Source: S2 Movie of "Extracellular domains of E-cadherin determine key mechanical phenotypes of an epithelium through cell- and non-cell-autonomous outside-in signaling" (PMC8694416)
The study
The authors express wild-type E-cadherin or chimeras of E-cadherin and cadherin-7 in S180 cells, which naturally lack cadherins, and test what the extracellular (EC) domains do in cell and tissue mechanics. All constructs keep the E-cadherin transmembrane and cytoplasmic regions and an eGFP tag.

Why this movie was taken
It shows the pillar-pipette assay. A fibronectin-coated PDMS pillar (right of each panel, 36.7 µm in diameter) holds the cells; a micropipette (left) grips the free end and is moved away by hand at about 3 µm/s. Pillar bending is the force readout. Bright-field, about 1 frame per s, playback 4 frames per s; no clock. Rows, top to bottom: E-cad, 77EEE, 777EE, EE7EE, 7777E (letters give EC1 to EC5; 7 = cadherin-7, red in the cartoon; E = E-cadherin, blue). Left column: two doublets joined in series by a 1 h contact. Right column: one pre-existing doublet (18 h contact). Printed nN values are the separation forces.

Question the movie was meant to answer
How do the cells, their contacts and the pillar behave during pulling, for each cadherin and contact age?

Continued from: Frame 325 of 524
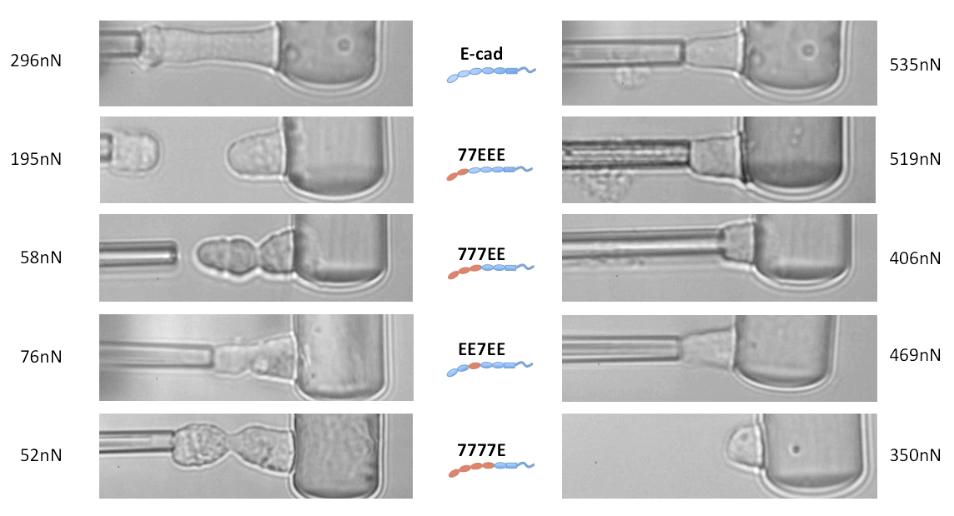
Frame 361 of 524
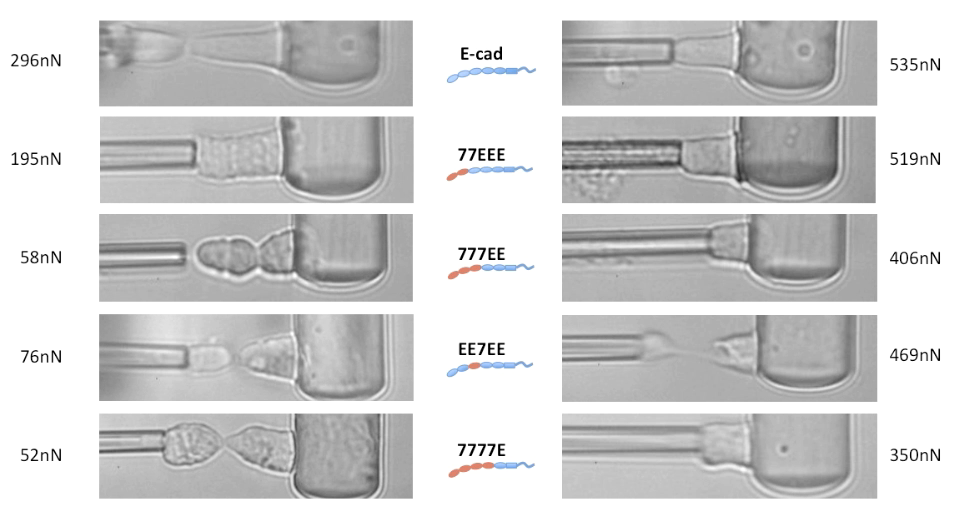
Two EE7EE contacts of different age fail almost together, and age alone changes how they fail. The 18 h doublet (a replay) starts to give before it breaks: the pipette moves back only about 2 µm, yet the cells lengthen nearly 4 µm and the pillar eases from almost 9 to 7 µm of bend. So roughly a fifth of the peak force is lost while the pair is still joined, as expected if links peel or the cortex yields. Then the remaining bend goes at once, leaving cones linked by a faint strand. The 1 h chain parts at its indentation with almost no recoil, leaving two blunt pieces, so too few bonds had probably strengthened to pull out cortex.

The 1 h E-cad column behaves more like a mature contact. It stretches, then collapses into two long cones meeting nearly tip to tip. Its pillar recoils only about 2 µm and keeps about 3 µm of bend, so the bridge still bears well over half of the peak load.

The 1 h 7777E neck thins almost to a point without loading its pillar much. The 18 h E-cad, 77EEE and 777EE doublets hold as their pillars bend 1–2 µm further. The 1 h 77EEE and 18 h 7777E chains are restarts, gripped again.

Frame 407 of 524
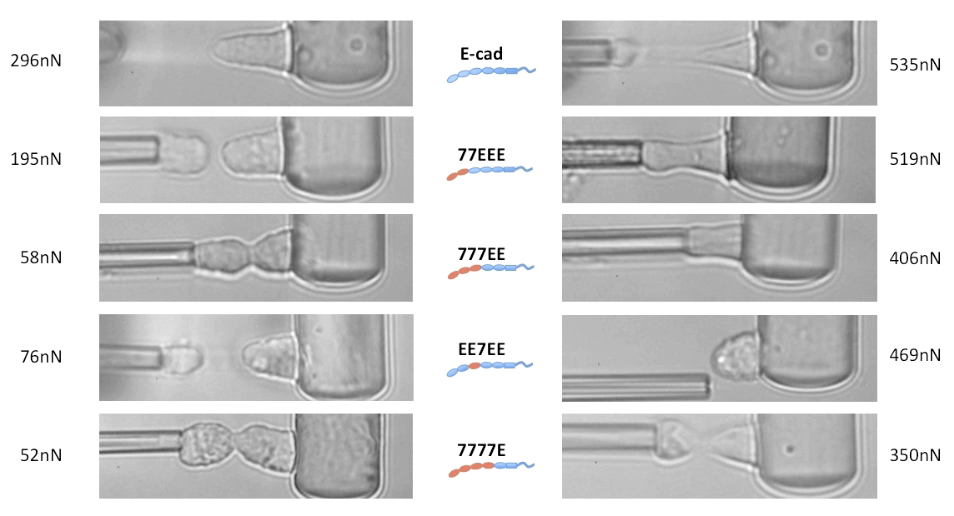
Two E-cadherin-tailed contacts part in stages, and the bridge left by the young one still carries most of its load. In the 1 h E-cad chain, the tip-to-tip bridge breaks and the pillar springs back a further 3 µm, more than in the main collapse, so some cadherin bonds and their cortical links probably held at the tip. The anchored cell then shortens to a blunt cone, fitting cortical tension. By contrast, the faint 18 h EE7EE strand disappears with less than 1 µm of recoil, as expected of a membrane tether; its gripped cell rounds while its fibronectin-anchored partner stays angular.

In replays, the 18 h E-cad doublet stretches until its pillar is bent about 9.5 µm, then collapses to a long cone and thread as the pillar recoils about 8 µm. The 18 h 7777E cells are again drawn into facing cones, and the 1 h 77EEE column splits into blunt cells. The 1 h 7777E neck also parts, with hardly any recoil, before its clip restarts.

The 18 h 77EEE contact still holds: its cells lengthen about 11 µm and waist as the pillar bends 3–4 µm more and then levels off. The 18 h 777EE doublet stretches less. The 1 h 777EE chain is newly gripped, its pillar hardly moved. The intact 18 h EE7EE and 1 h 7777E cells are restarts.

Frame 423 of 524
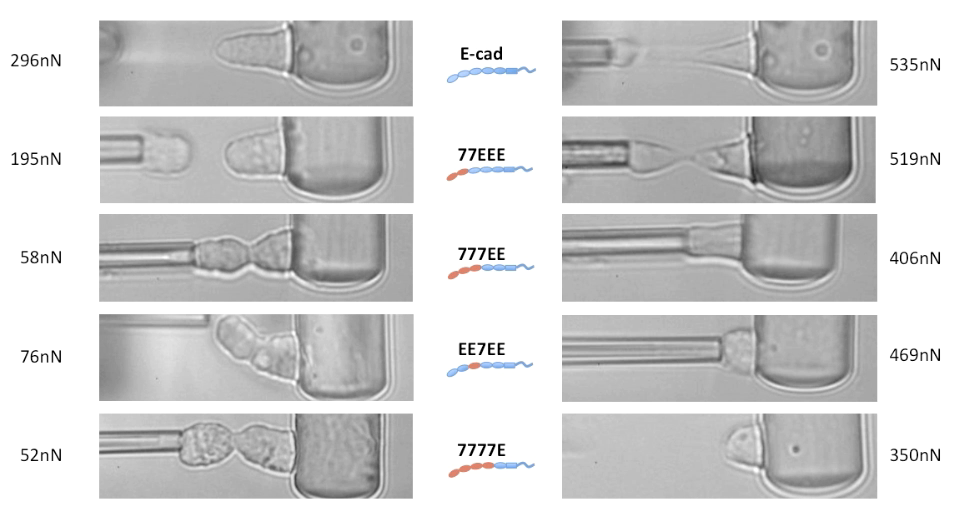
The mature 77EEE contact gives way again, and this replay shows how its failure reshapes the cells. The waisted 18 h doublet first keeps its pillar bent, then suddenly collapses into two cones joined tip to tip, and the pillar springs back about 8 µm. The pair lengthens by roughly 13 µm while the pipette retreats only 4–5 µm, so most of that stretch comes from the recoiling pillar. Probably, as cadherin bonds peel inward from the contact edge, the pillar's stored elastic energy helps drag the cells apart, while the fibronectin attachment holds.

In the replayed 18 h 7777E doublet, the bridge breaks with about 2 µm more recoil, leaving one blunt cell on the pillar. This is the same trial, so it adds no new support for residual bonds there.

The parted 1 h 77EEE cells only move farther apart. The 1 h EE7EE chain is a restart, and its 18 h counterpart is newly gripped without appreciable pillar bending. The E-cad, 777EE and 1 h 7777E views are unchanged.

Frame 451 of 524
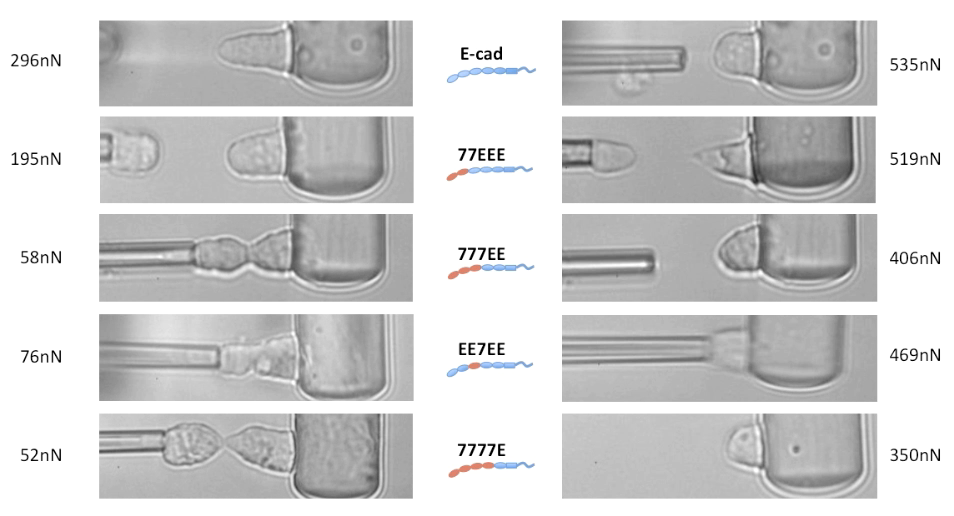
The two strong contacts that fail here end differently, showing that loss of force and final separation need not coincide. The 18 h 777EE doublet (a replay) has its pillar bent 6–7 µm, then parts completely from one view to the next. The pillar recoils about 6 µm, leaving short, separate cones, so force and continuity are lost together as far as these views resolve. The 18 h 77EEE pair had already shed its load; its bridge persists, then snaps without further recoil, and the gripped cell shortens to a blunt dome. What was left there was probably mostly membrane. Likewise, the 18 h E-cad thread fades while its pillar barely moves.

Elsewhere load is only building. The 18 h EE7EE cells draw out into a taper as their pillar bends about 3 µm, whereas the 1 h EE7EE chain is pulled into line without bending its pillar. The 1 h 7777E neck thins almost to a point, again with hardly any deflection: its small contact cannot pass on much force.

The intact 18 h E-cad and 777EE cells are restarts.

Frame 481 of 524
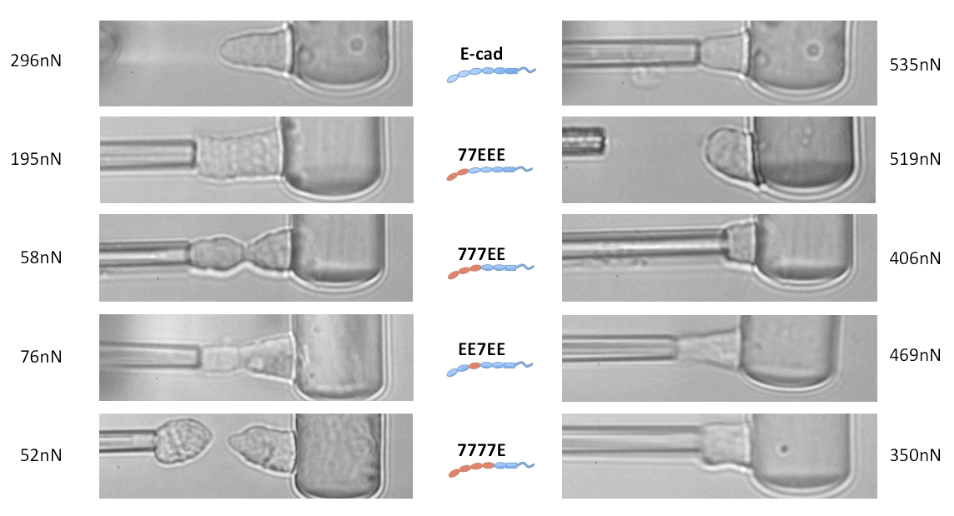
Contact age separates the two 7777E adhesions here. The 1 h neck gives way with less than 1 µm of pillar recoil, leaving tapered cells whose tips draw back slightly, as cortical tension would do. In the restarted 18 h doublet, the newly gripped cells bend their pillar 4–5 µm and stay joined. Same ectodomains, same tail: the mature contact has probably gained area, bonds or cortical coupling, though the movie cannot say which.

The 1 h EE7EE chain lengthens about 6 µm, shared between its narrow outer part and its pillar-bound part, while its pillar moves about 1 µm. These cells can thus extend considerably under a force too small to bend the pillar much. The 18 h EE7EE doublet also stretches, by roughly 9 µm in all, but carries far more load. Its pillar first bends a further 4 µm, to almost 9 µm, then eases back about 2 µm while the cells go on lengthening. Force has therefore passed its peak with the contact unbroken, as expected if links are peeling or the cortex is yielding.

The 18 h E-cad and 777EE doublets are gripped, with about 4 and 1 µm of bending so far. The intact 77EEE cells, young and old, are restarts; the young chain is gripped again.

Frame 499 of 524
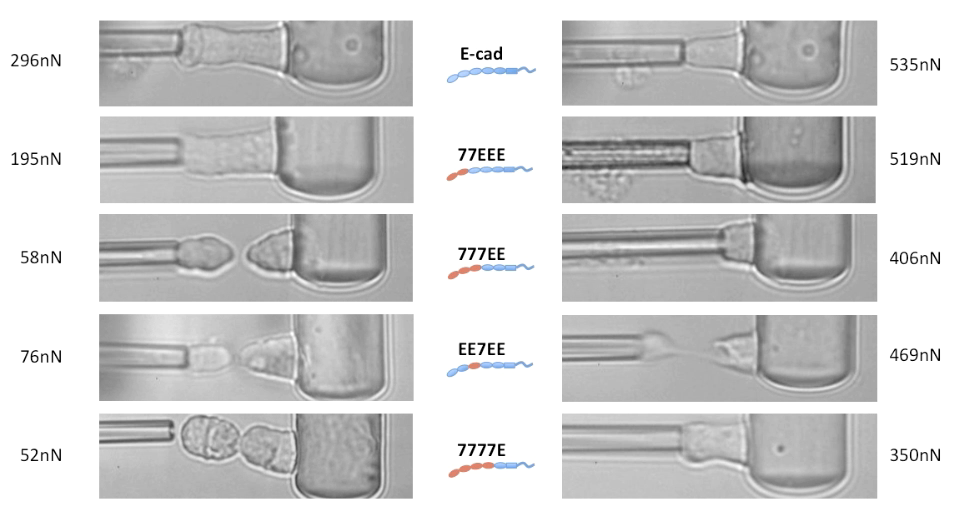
Mature and young EE7EE contacts fail almost together again, in replays of the same trials. The 18 h doublet, already past its peak force, collapses between one view and the next. The pillar recoils 6–7 µm, leaving two drawn-out cells joined by a faint strand. A partial loss of force followed by sudden collapse fits load shifting from broken links onto the remaining ones. The 1 h chain keeps a fairly broad junction in its last intact view, then is reduced to two blunt ends with at most a short, faint link between them and almost no recoil. The 1 h 777EE neck also snaps without appreciable recoil, leaving pointed cells. Tip shape therefore tracks separation force poorly among weak young contacts (58 and 76 nN).

The contacts still holding pass on load. The 1 h 77EEE column bends its pillar about 2 µm further while lengthening about 3 µm. The 18 h 7777E and E-cad cells lengthen about 4–6 µm, with 1–2 µm more bending. The 18 h 777EE doublet barely changes.

The E-cad and 7777E chains (1 h) and the 18 h 77EEE doublet are restarts; 7777E is not yet gripped.

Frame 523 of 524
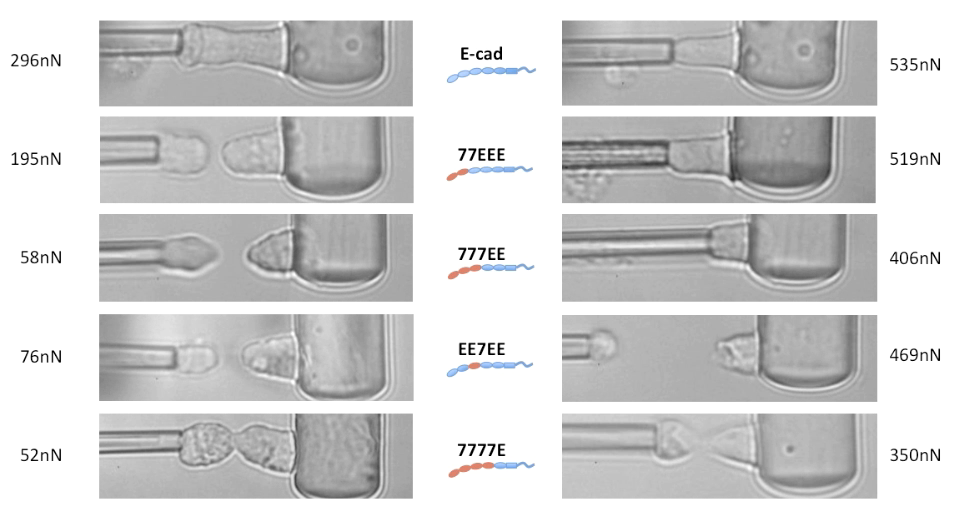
Two strong contacts fail here while the fibronectin attachments hold, as in every trial shown. In replays, the 1 h 77EEE column parts into blunt-ended cells and its pillar recoils about 2 µm. The 18 h 7777E doublet collapses into facing, drawn-out cones with about 3 µm of recoil, its bridge still holding some bend. The young 77EEE contact therefore loaded its pillar without leaving its cells as pointed, so contact age may affect how far cortex is dragged out before the links fail.

The 18 h EE7EE strand vanishes with less than 1 µm of recoil. Its gripped cell rounds, probably under cortical tension, while the anchored partner stays angular.

The 18 h E-cad, 77EEE and 777EE doublets still hold, stretching as their pillars bend about 1, 4 and 2 µm further. The gripped 1 h 7777E chain keeps its narrow neck and hardly moves its pillar.

Taken together, ectodomains, especially EC3, appear to set how quickly adhesion strengthens, and time largely makes up the deficit. With one trial per condition, that remains an inference.

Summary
S180 cells expressing cadherin chimeras form a chain from fibronectin-coated pillar to pipette. The pull crosses integrin attachments, cell cortex and cadherin contacts in series, so the weakest link fails first. In every trial shown, that was a cell-cell contact; the innermost cell stayed on its pillar.

Before loading (frame 1), young E-cad and 77EEE chains already have broad contacts, whereas the three chains carrying cadherin-7 EC3 are necked or indented. First breaks are seen by frame 47 (18 h 7777E, 1 h 77EEE). By frame 83, 1 h 7777E and the 18 h E-cad, EE7EE and 777EE doublets have yielded. 18 h 77EEE, 1 h E-cad and 1 h EE7EE follow by frame 111, and 1 h 777EE by frame 215. Strong contacts stretch both cells and bend the pillar, then collapse within one view; weak ones part with almost no recoil. Before collapse, 18 h 77EEE stops gaining force and 18 h EE7EE loses about a fifth of it while still joined (frames 245, 335, 481). Several freed cells shorten or round, probably under cortical tension. Each trial is a short set of images, each held for about 20 frames and then repeated, so later frames add detail, not replication, and "sudden" means within a few seconds at best.

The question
The movie answers it partly: the behaviour is clear, its cause is not. Young E-cad and 77EEE columns stretch and bend their pillars about 5 and 3 µm before parting (frames 325, 361, 499), whereas young 777EE, EE7EE and 7777E separate at a necked or indented junction with only about 1 µm (frames 143, 215, 481). All five 18 h doublets bend their pillars 5–10 µm and leave cones, sometimes bridged (frames 83, 273, 407, 451). Across all ten trials, peak bending tracks the printed forces closely, at roughly 57 nN per µm: 52–296 nN at 1 h, 350–535 nN at 18 h. This suggests EC domains, with EC3 a candidate, strongly affect early strengthening. One trial per condition, expression not shown here and different chain geometry limit that conclusion. In the authors' confocal movie of these cells (S5), 7777E fluorescence is displayed about threefold dimmer than the other four, which look alike, so its low forces may partly reflect less protein.

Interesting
1. Contact shape before pulling roughly predicts early strength (frame 1). EC3 may limit contact expansion rather than strength per area. Moderately sure of the pattern, unsure of the cause. Test: measure contact area and eGFP density over time, and normalise force.

2. Force loss and final separation can come apart. The 18 h 77EEE bridge breaks almost without recoil (frames 287, 451), but the 18 h 7777E bridge releases about 2 µm (40% of its peak bend, frame 291) and the 1 h E-cad bridge about 3 µm (over half, frames 143, 407). Some tips may keep linked cadherins while others are membrane tethers. In other doublets, cadherins collect at tether bases, suggesting that the link fails on its cytoplasmic side (PMC3722483); if so here, the ectodomains may set how many links form rather than where they break. Fairly sure of the recoil difference, unsure of its cause. Test: image eGFP, actin and membrane during rupture at higher frame rate.

3. The ends left after rupture do not simply follow force: young 77EEE cells are blunt at 195 nN, young 777EE cells pointed at 58 nN (frame 523). Contact size, cortical coupling or pulling geometry could explain this. Low confidence with one trial each. Test: repeat at controlled pulling rates while perturbing α-catenin or myosin II.

